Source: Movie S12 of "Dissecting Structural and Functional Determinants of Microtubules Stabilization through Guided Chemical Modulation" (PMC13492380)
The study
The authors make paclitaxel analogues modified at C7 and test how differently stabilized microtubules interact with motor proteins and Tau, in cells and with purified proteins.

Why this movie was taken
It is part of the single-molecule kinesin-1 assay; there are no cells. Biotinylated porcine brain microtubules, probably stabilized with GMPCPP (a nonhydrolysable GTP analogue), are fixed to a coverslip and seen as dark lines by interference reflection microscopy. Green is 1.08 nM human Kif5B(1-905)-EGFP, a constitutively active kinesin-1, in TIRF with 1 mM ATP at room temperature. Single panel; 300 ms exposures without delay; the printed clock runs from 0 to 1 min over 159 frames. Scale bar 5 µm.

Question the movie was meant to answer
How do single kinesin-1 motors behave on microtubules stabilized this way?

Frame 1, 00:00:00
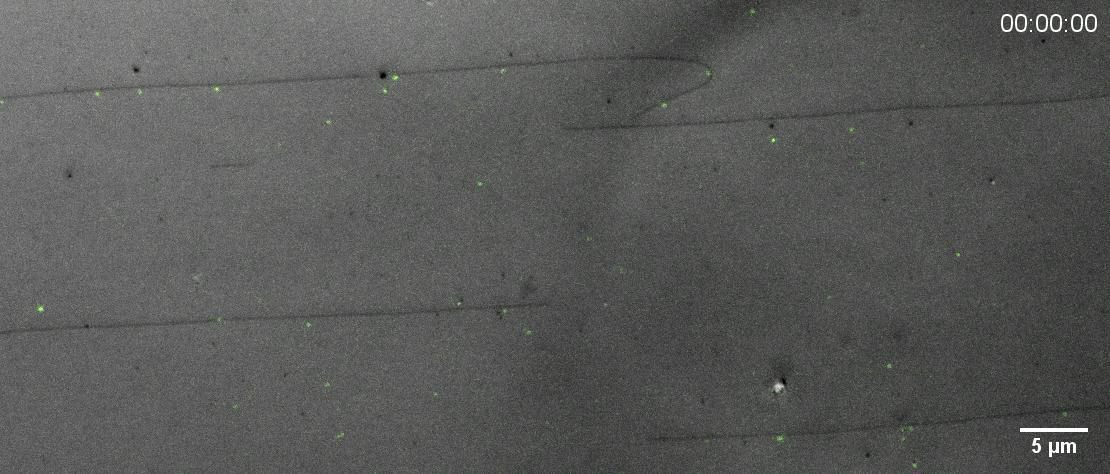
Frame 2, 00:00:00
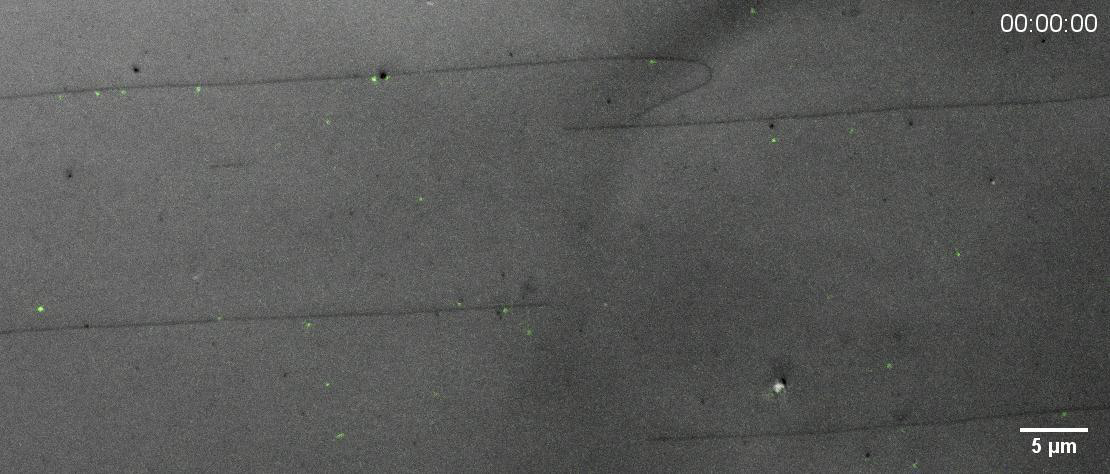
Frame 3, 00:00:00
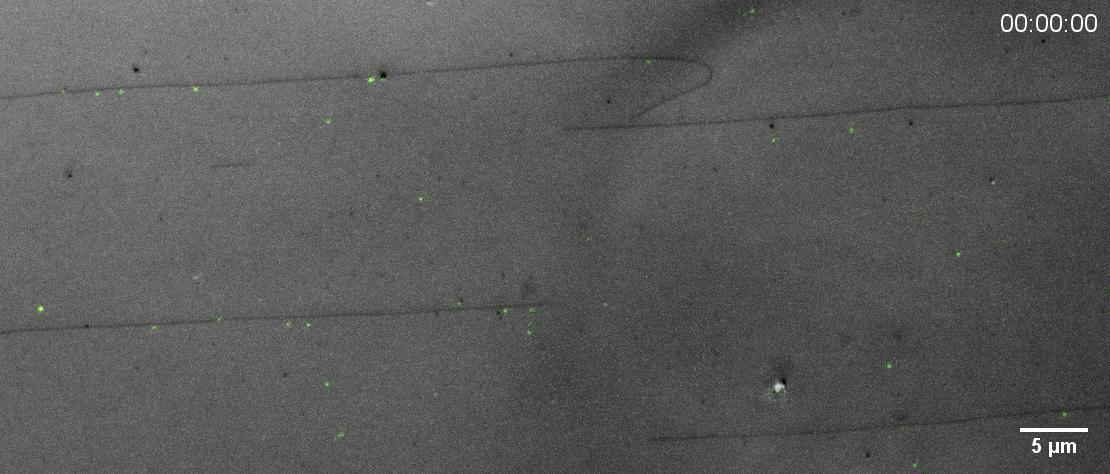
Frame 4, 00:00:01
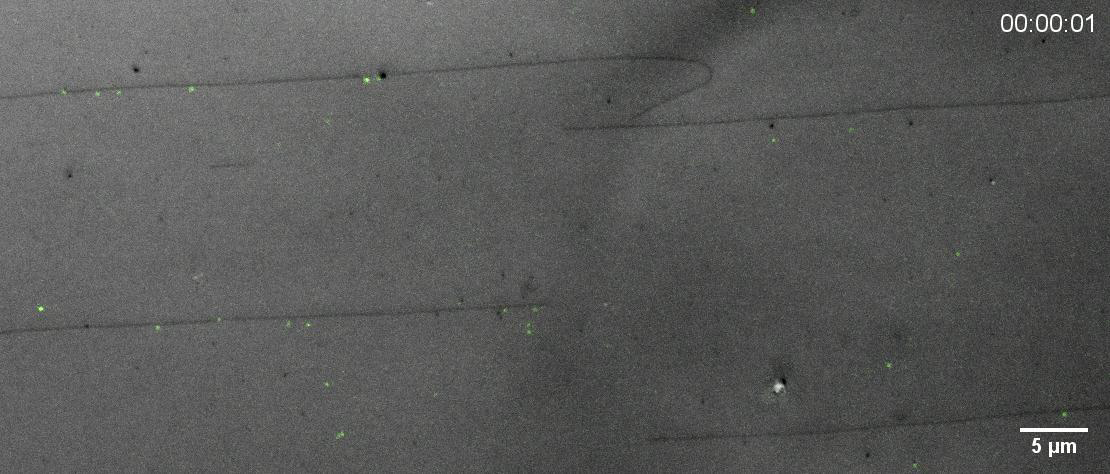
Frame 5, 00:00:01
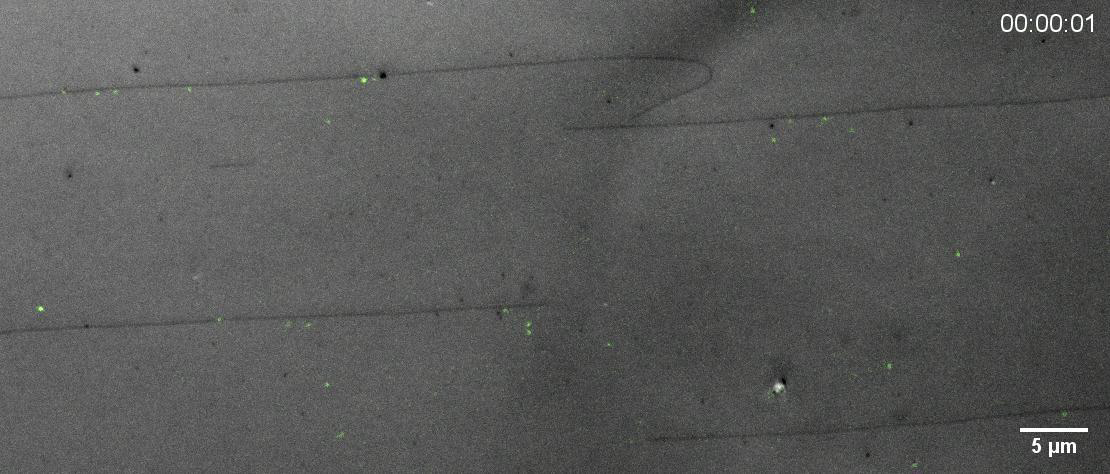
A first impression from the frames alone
Kinesin-1 spots walk 11-29 µm without leaving the lattice. The notes followed one spot for about 29 µm (0-44 s) and two others for about 17 and 11 µm, at roughly the normal 0.65-0.7 µm/s. Single kinesin-1 usually runs about 1 µm, and with such a run length a 29-µm run by one motor is essentially impossible. The spots probably contain several motors (oligomers through the long coiled coil kept in 1-905, or small aggregates), or the buffer or lattice state greatly slows release. Most other runs ended within 1-3 µm, which favours a distinct subpopulation over a general lattice effect.

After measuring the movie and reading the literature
Three unusually long kinesin runs, probably multi-motor spots
Three of 67 kinesin runs in one movie covered 11 to 28 micrometres where most covered about 2, and these three spots looked about twice to nearly three times as bright as neighbours and faded gradually, so they probably, but not certainly, carried more than one motor molecule.

The test that would decide this, counting bleaching steps on raw data, cannot be run on a compressed overlay, and the second kinesin movie did not reproduce the effect. What follows rests on 3 of 67 runs in one movie.

A kinesin-1 dimer usually lets go after a micrometre or two. Most motors here do so: 67 hand-read runs on four microtubules have a median of 2.1 µm and fast runs average 0.71 µm/s, in line with the 1.54 µm published for the same 1-905 construct (PMC7305210).

Three spots do not. One walks 27.6 µm in 44 s until it leaves the field; one walks 20 µm, sits about 20 s and moves on; a third goes at least 11 µm. All were already walking when first seen. The longest track is continuous, its doubtful gap being a slow visible spot, and relay by successive motors is unlikely at the measured landing rate. With the other runs' scale of 1.8 µm, a 27.6-µm run is expected 0.00001 times per movie; one pooled exponential raises this to 0.01. Two exponentials fit much better.

These three spots start 1.9-2.7 times brighter than the local median, above all 19 nearby shorter runs, and fade with a decay time of 25-33 s. An immobile spot that fell in two steps suggests 3-5 EGFPs rather than two. Two of the walkers hesitated at the same lattice point 15 s apart, behaviour reported for many-motor cargos and not for single kinesins.

The evidence is not one-sided. Three other immobile spots vanished in one step from nearly twice that unit; if this was bleaching, the long walkers could be plain dimers. Over its first six frames one of the three is only at the 80th percentile, some short runs elsewhere are as bright, and length does not correlate with brightness overall. Runs of 9.6 and 14.7 µm had near-ordinary brightness. In the probable paclitaxel movie 1 of 84 runs passed 9.5 µm, and it was not bright.

I therefore hold the multi-motor reading at about 65%, long-lived single dimers at 25%. A lattice effect on all motors is disfavoured, since short runs share the same microtubules.

The paper treats each line as one motor and, in the text read, does not mention oligomers; no figure could be seen and the supplement was unreadable. KIF5A tetramers are published. This is a modest caution: a few multi-motor spots could inflate run length and binding time.

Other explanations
1. Single dimers in a long-bound state (for example a tail tether kept by 1-905), or a lucky tail of the normal distribution with length-biased sampling (25%). For: all three were already walking when first seen, which favours long-lived walkers; one pooled exponential expects 0.10 runs >=20 µm; the alternative EGFP unit fits dimers; UL1, UL8 and the PTX 11.2 µm run are long without being bright. Against: local brightness and about fivefold to threefold fading.
2. Lattice or buffer slows release for all motors (5%). Against: most runs on the same microtubules end within 1-3 µm. Not excluded: a local lattice patch.
3. Motors handing over (3%). Against: continuous tracks; at 0.0064 landings/µm/s a new motor lands within +/-0.5 µm and 0.76 s with probability about 0.005 per detachment. The LL1/LL2 crossing is an exception where identity is ambiguous.
4. Drift or display artefact (about 1%). Against: immobile spots keep their x while these move.

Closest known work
PMC7305210 (opened, passages) is nearest: same KIF5B 1-905-GFP type of construct, median run 1.54 µm and interaction 1.84 s alone, rising to 5.77 µm with TRAK1. Same: typical runs match. Differs: here 3 of 67 runs reach 11-28 µm with no adaptor. Its survival curves were not examined for long outliers.
PMC10907169 (opened, passages): KIF5A mass photometry, mostly dimers plus a likely tetramer peak without light chains; it cites earlier reports of tetramers and of an oligomer-forming ALS mutant. Differs: KIF5A, no run lengths in what I read.
PMC5347089 (opened, passages): single kinesins leave at defects and do not pause preferentially; many-motor cargos pause.
PMC6139881 (opened, passages): crowding and pausing model, run length about 1 µm.
PMC9365671 (opening of abstract only): MAP7 lengthens kinesin-1 runs.
That coupled motors run farther is established knowledge. Left as new: only a possible self-assembled minority in KIF5B 1-905, from 3 spots.

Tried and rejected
A first intensity measure biased by the dark microtubule was replaced. A one-dimensional free tracker lost UL0 (55% of frames) and was replaced by a search along the path, which is less independent because the path was drawn by eye; the apparent gap at frames 80-88 proved to be a slow visible spot. A global length-brightness correlation was tested and is absent. An EGFP unit from immobile spots is ambiguous: two-step spots give about 250, one-step losses 450-680. Figures and supplement text could not be read.

